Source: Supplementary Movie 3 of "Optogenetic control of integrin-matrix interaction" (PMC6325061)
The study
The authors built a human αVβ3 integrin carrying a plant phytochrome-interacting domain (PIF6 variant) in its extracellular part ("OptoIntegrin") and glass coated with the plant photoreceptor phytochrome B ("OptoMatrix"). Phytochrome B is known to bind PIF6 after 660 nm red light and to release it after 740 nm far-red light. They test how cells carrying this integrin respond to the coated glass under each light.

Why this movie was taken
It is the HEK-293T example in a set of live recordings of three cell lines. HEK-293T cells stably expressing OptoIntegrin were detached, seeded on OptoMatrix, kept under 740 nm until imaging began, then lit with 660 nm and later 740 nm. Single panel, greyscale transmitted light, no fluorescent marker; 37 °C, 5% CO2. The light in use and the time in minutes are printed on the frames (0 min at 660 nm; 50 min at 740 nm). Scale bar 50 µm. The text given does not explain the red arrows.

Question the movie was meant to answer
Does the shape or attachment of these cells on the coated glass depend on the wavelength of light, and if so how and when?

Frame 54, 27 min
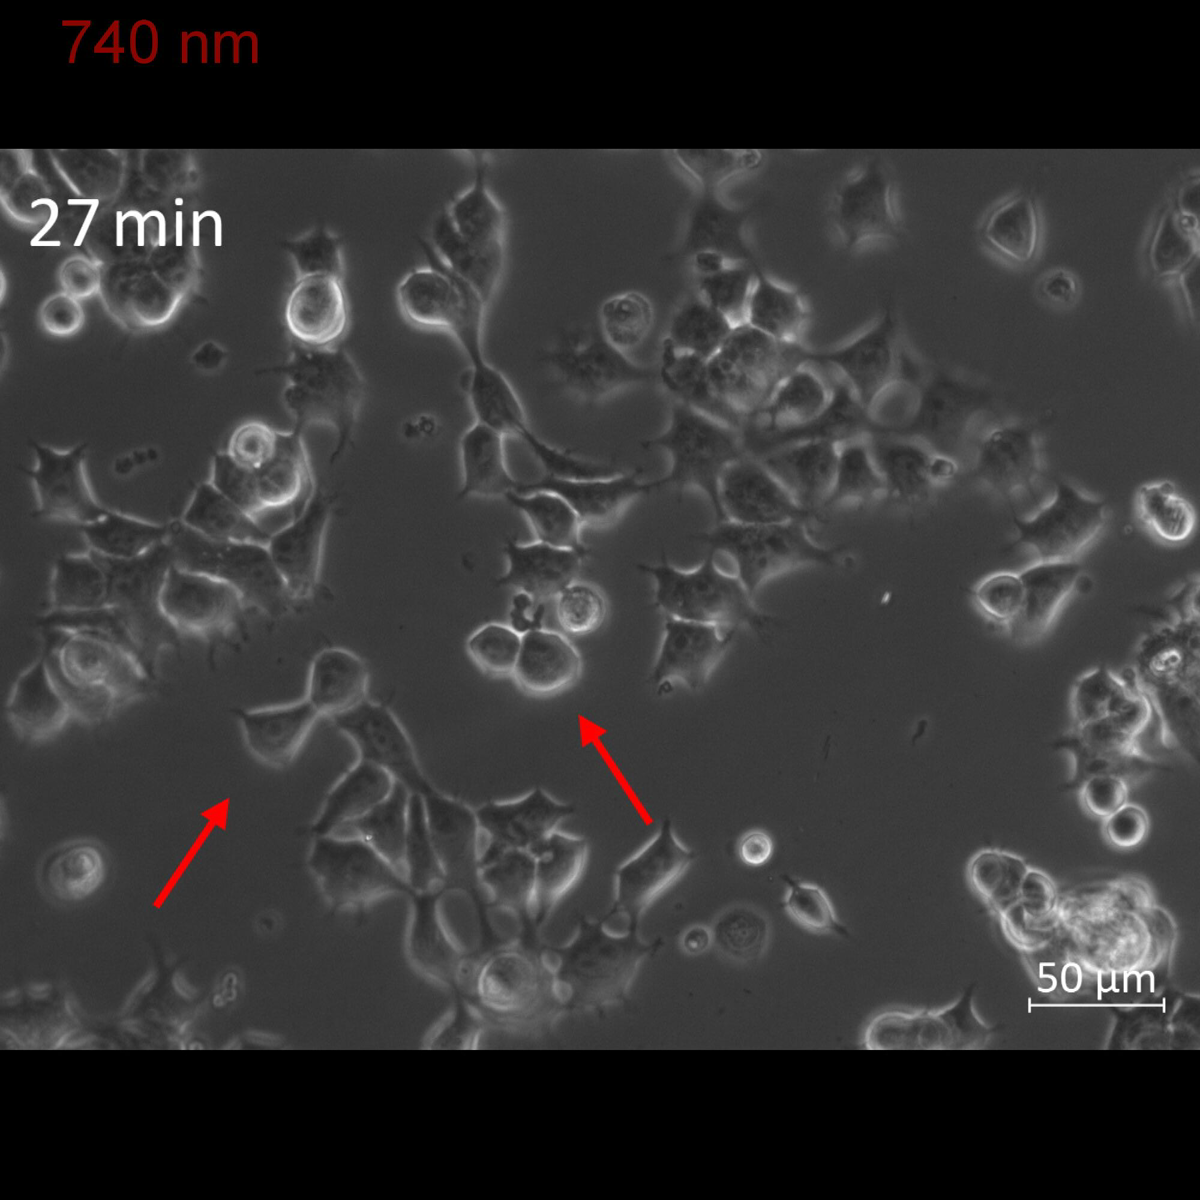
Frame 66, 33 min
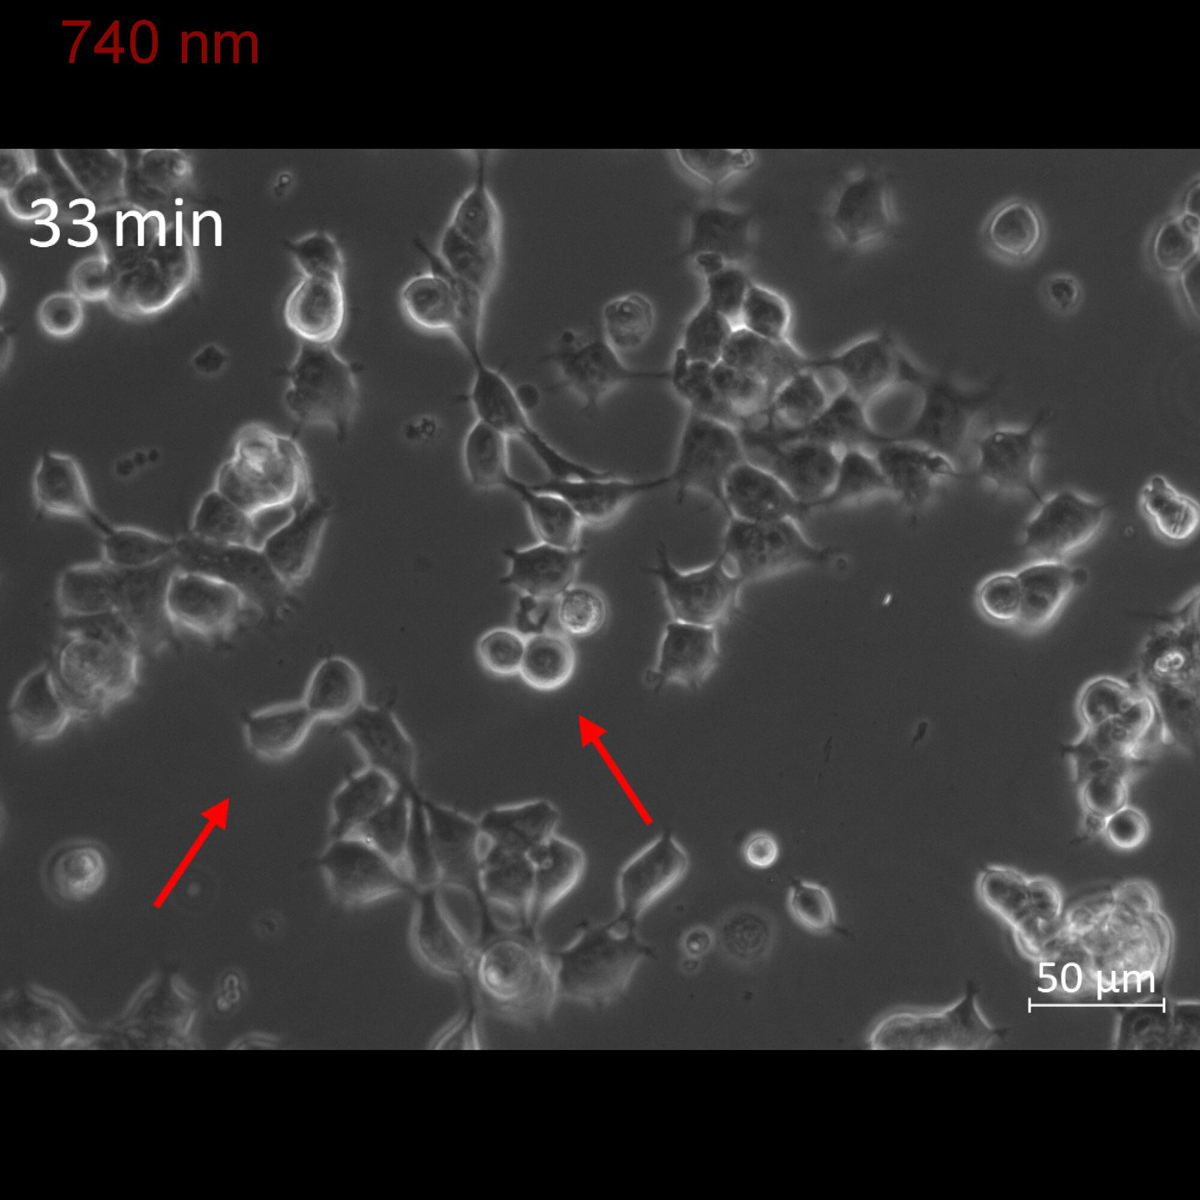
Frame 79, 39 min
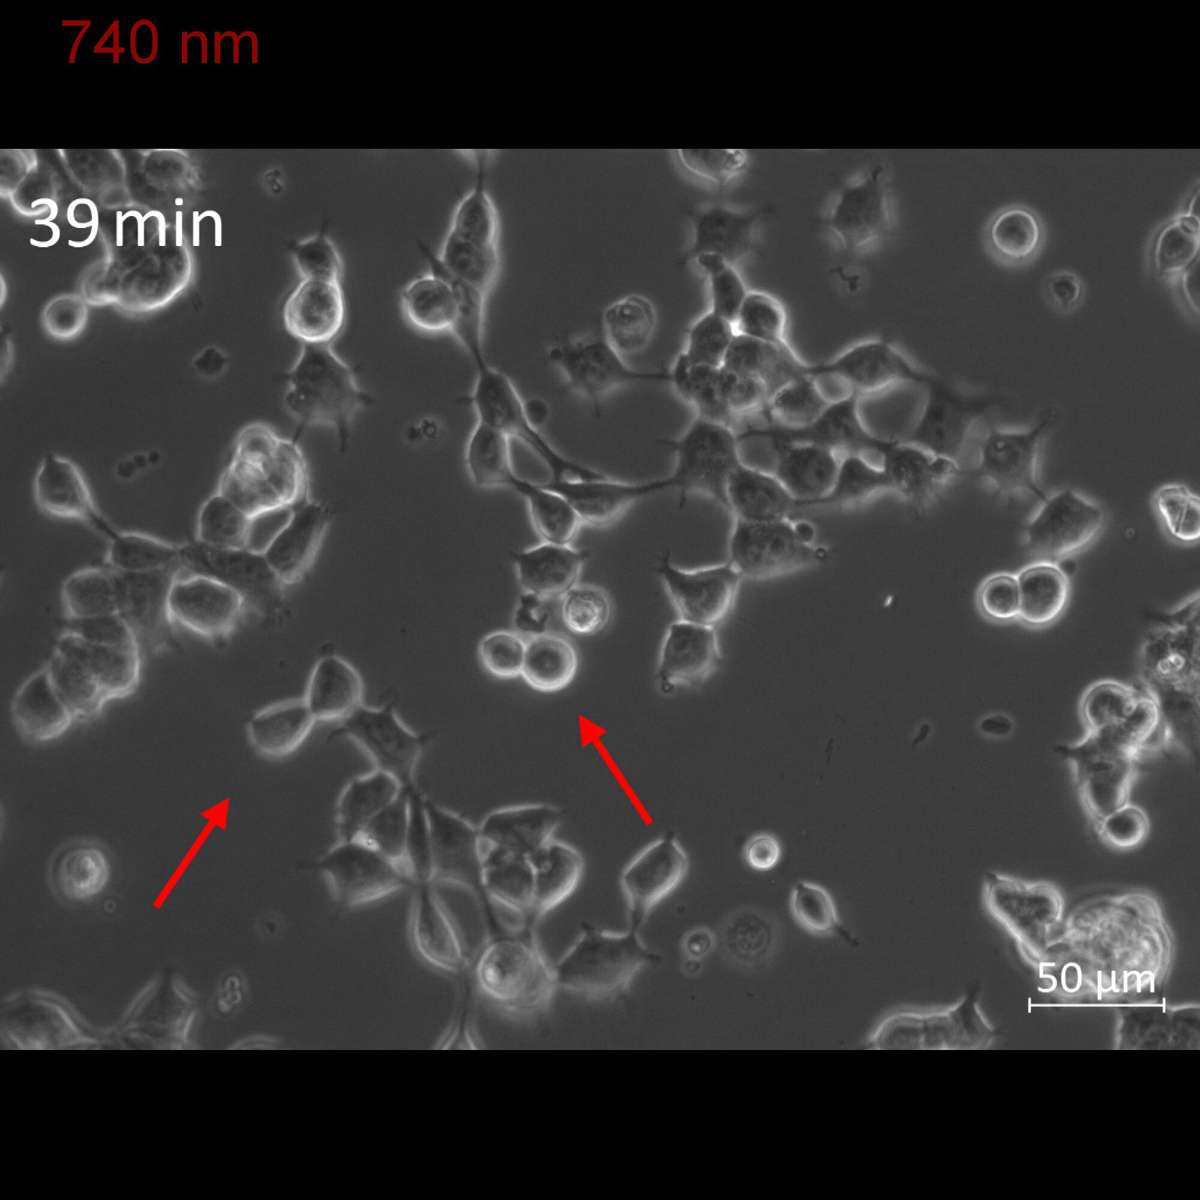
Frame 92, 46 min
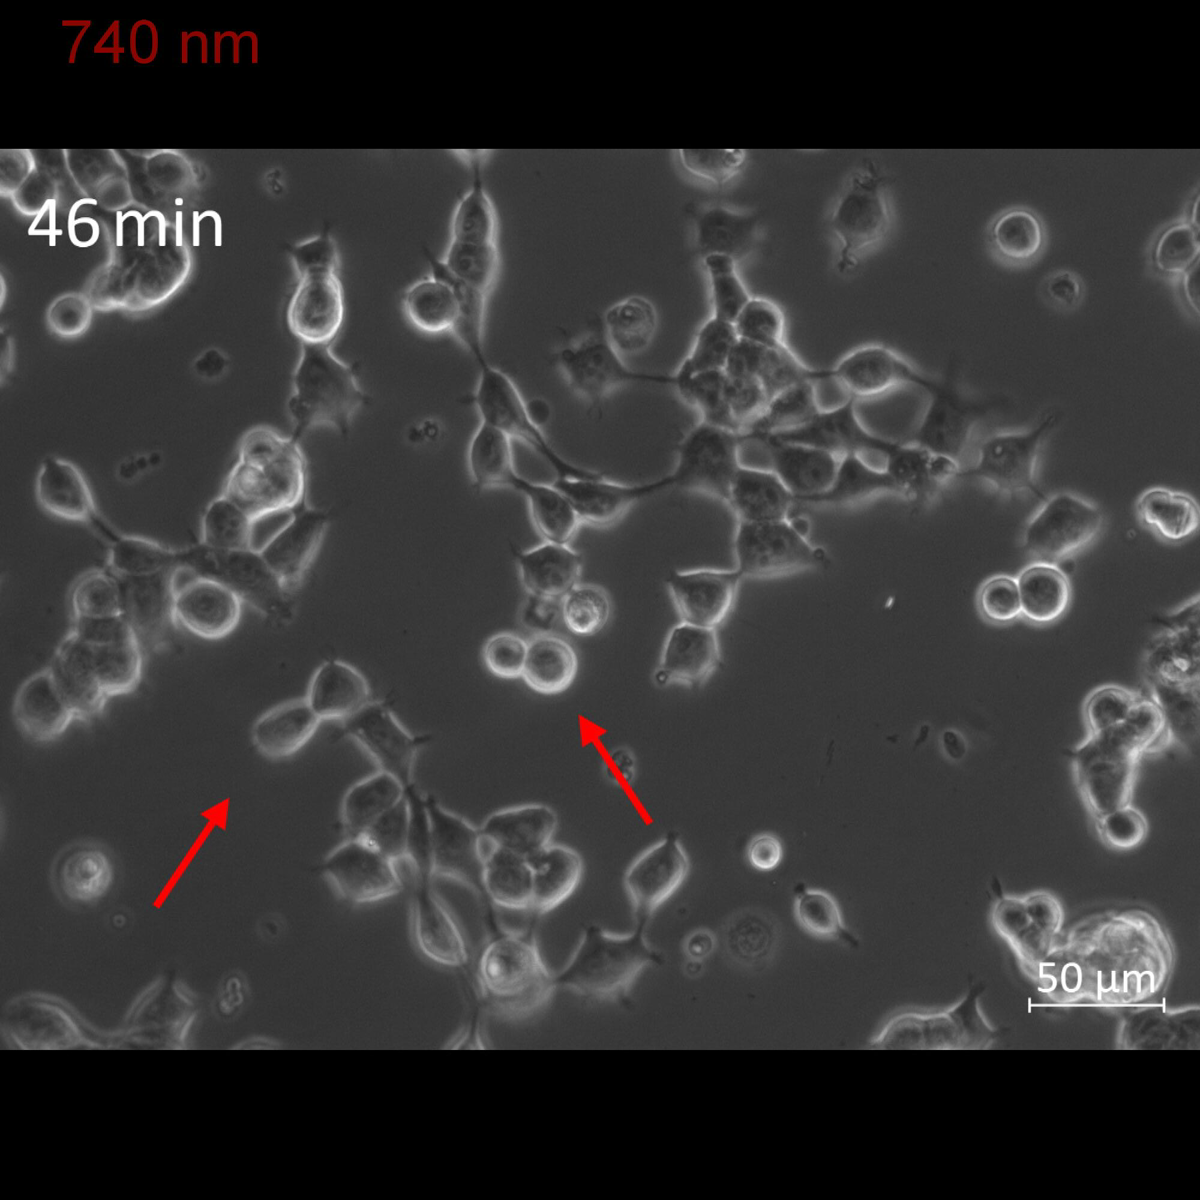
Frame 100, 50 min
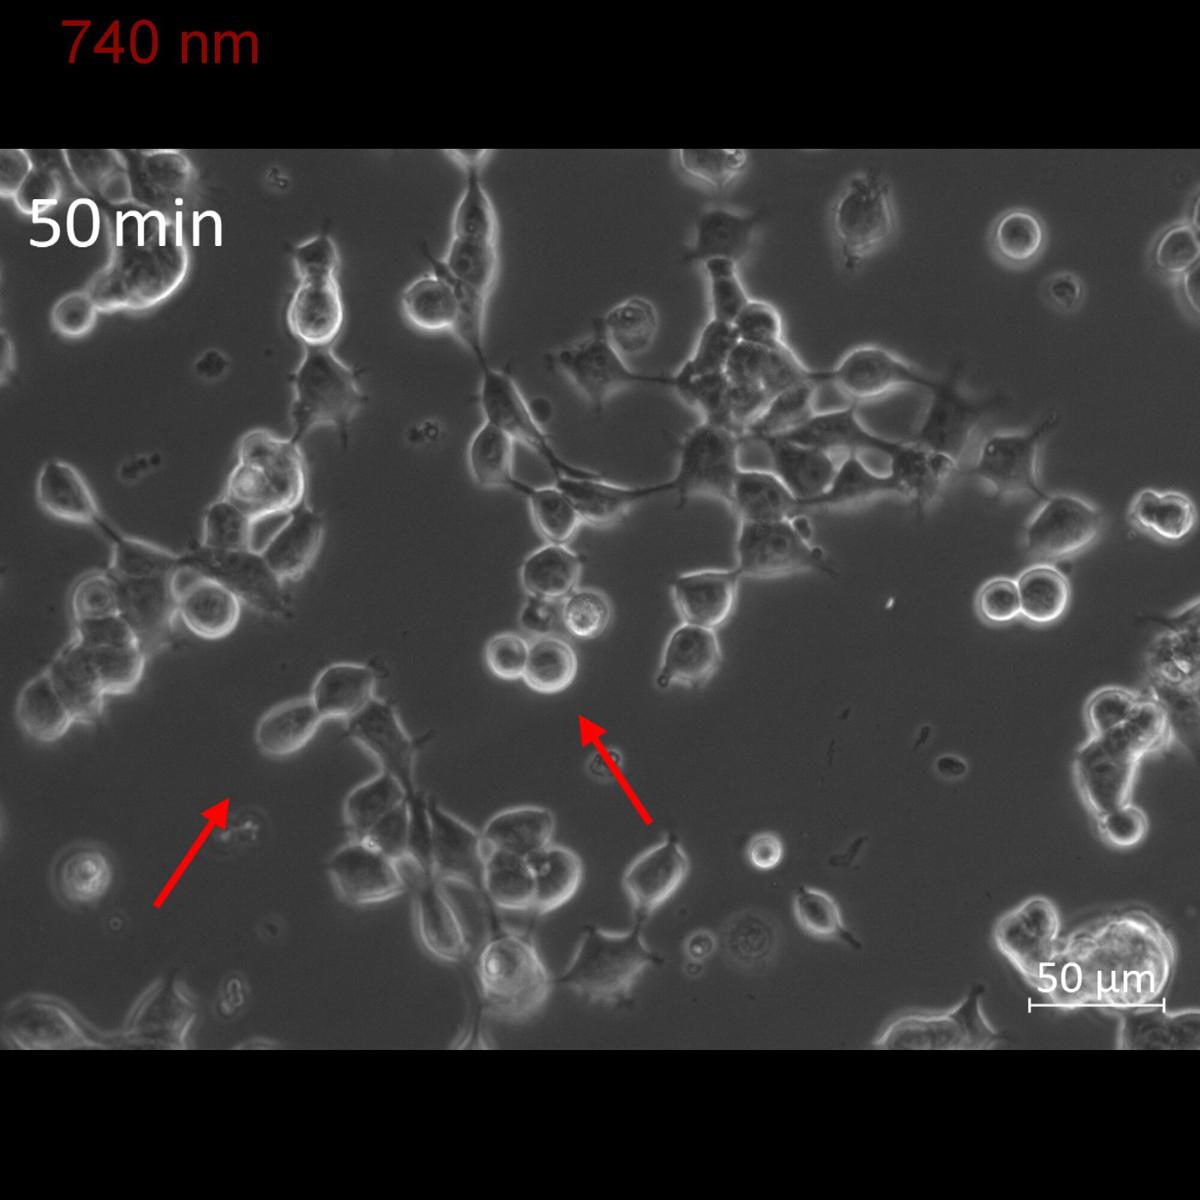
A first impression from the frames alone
Two isolated neighbours, both flattened under 660 nm, have opposite fates under 740 nm. Seen: both cells flatten early, lack obvious neighbours and get the same printed light. After the switch one loses its corners and is round by about 28-33 min, while the other stays flat and spiky to 50 min. A similarly persistent spiky cell lies below the bright oval cell at upper left. Cell-cell junctions cannot easily explain the difference. Inference: release may be close to all-or-none per cell, set by OptoIntegrin level, native integrin or secreted-matrix grip, or contractility. A drifting fragment touches the spiky cell late (about 46 min), well after the fates had split.

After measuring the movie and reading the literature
Neighbouring cells let go at different speeds
When the light that should release the engineered grip comes on, one isolated cell rounds up within minutes while its isolated neighbour stays flat for at least ten minutes longer and shrinks only late, a difference seen in one pair of cells and with an untested cause.

What cannot be tested comes first: these are unlabelled phase images, with no receptor stain, integrin block, contractility inhibitor or constant-660 recording. No cause of the difference can be established.

What is seen is a single pair. Two isolated HEK cells near the top right flatten under 660 nm. After the change to 740 nm, one of the two pulls in its corners within minutes and becomes a bright sphere; the other holds its outline for at least ten minutes more. Body area goes from 230 to 168 um2 in the first by frame 60 and from 332 to 314 in the second. The field drifts by no more than 0.3 pixel.

"Opposite fates" is too strong. The slow cell's outline tightens late, ending at 0.66 of its area against about 0.56 for the fast one. However, debris is on it by about 36 min, earlier than first reported, and the main fall coincides with a second piece joining; the footprint with halo does not shrink. Late contraction is likely rather than proven. The split itself precedes the debris by about 8 min. The proposed third cell at upper left touches neighbours and shrinks.

Uneven release also occurs in both other movies: in MCF7, 3 of 8 hand-picked cells collapse to 0.22-0.30 and 5 keep 0.66-1.0; in HeLa, 3 of 6 usable cells end at 0.30-0.51 and 3 keep 0.71-0.86. Is release all-or-none? Seven HEK cells form one run from 0.47 to 0.69, against it. MCF7 has a gap that leans towards it but does not pass a simulated threshold, and power at these numbers is about a third. The question stays open.

I favour ordinary variation in rounding speed, at about 0.55. Rounding of detaching cells needs ROCK and actin, with feedback from adhesion loss (PMC10165398). My first idea, that pre-switch area sets the outcome, failed: rank correlation is 0.00 in HEK. Residual grip is a serious contributor, since these cells attach at 740 nm where the coating is scratched. Two expression classes are unlikely in HEK, which has one receptor peak.

The paper describes immediate retraction and shows one retracting cell. It also plots incomplete responses: paxillin clusters remain in over a third of HEK cells and some 15-20% of HeLa cells after 30 min, and YAP1 is mixed. What is left as new is one pair followed in time: a caveat about single-cell release, not a new phenomenon.

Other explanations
Causes can act together, so these do not sum to one.
(a) Light-independent grip under the slow cell (coating gap, serum or secreted matrix, native integrin): about 0.4 as a contributor. For: OptoIntegrin cells attach at 740 nm where the coating is scratched (Supp. Fig. 5b). Against: wild-type cells do not attach to intact coating; the slow cell spread in step with 660 nm. Untested.
(b) All-or-none release per cell: about 0.2 (raised). For: MCF7 gap, 3 against 5 cells; two-group fit better by BIC 2.2. Against: that is below the simulated 95% limit of 2.9; HEK (-4.6), HeLa (-2.2) and the pooled 21 (-1.5, limit -0.2) favour one group. Power is only 0.27-0.35 at n=7-8; the pooled test has 0.83 in the simulation but mixes cell lines and hand-picked cells.
(c) More OptoIntegrin or persistent PhyB binding in the slow cell: about 0.2. For: a small tail of HEK cells binds PhyB at 740 nm (Supp. Fig. 3c). Against: one narrow surface-receptor peak (Supp. Fig. 3b).
(d) Slow cell dead or damaged: about 0.1; it spread normally, but no viability marker.
(e) Debris: below 0.05 for the split, substantial for the late outline.
(f) Drift, focus or splice: below 0.03.

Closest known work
Nearest: PMC10165398 (opened, passages): rounding of interphase cells on Accutase or EDTA needs ROCK/actin; adhesions disassemble in rounding cells but not in those that stay flat. Same: rounding against staying flat after adhesion loss. Different: enzyme/chelator trigger, flat cells largely inhibitor-treated. Left as new: one pair of untreated isolated cells diverging after an optical release.
PMC6325061 (source, opened): same system, population paxillin and YAP1 only.
PMC6097145 (opened, passages): PhyB cells on PIF6 completely dissociate in 30 min of far-red, by counts; no integrin signalling.
PMC10724447 (opened, passages): reversible RGD by DNA; repeated spreading/contraction; negligible secreted matrix over short times.
PMC7496717 (opened, passages): green light releases cells within 20 min in the lit area.
PMC3517853, PMC6529501 (abstract openings only): trypsin de-adhesion kinetics depend on contractility.

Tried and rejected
Footprint including halo: misleading because the halo swells on rounding and debris merges; it shows little shrinkage in either cell. Replaced by a polar contour at the inner halo edge, which finds the visible retractions but cuts off spikes and underestimates round cells. Contour circularity does not separate the two cells (both about 0.8-0.9 before and through the switch). Four of 25 cells dropped after seeing overlays: HEK 'lemon' (already bright before the switch) and 'ringnbr' (contour), HeLa f (contour) and h (already round); their ratios (0.97, 1.22, 1.58, 1.04) would all have counted as non-shrinking, so dropping them matters. HeLa arrowed cell a kept 0.86, against 'arrowed cells retract'. Pre-switch area as predictor: failed. Two-group test: not established. My earlier statement that the pooled range has no evident gap is withdrawn for MCF7. Searches for two-class detachment on switchable surfaces: nothing relevant.

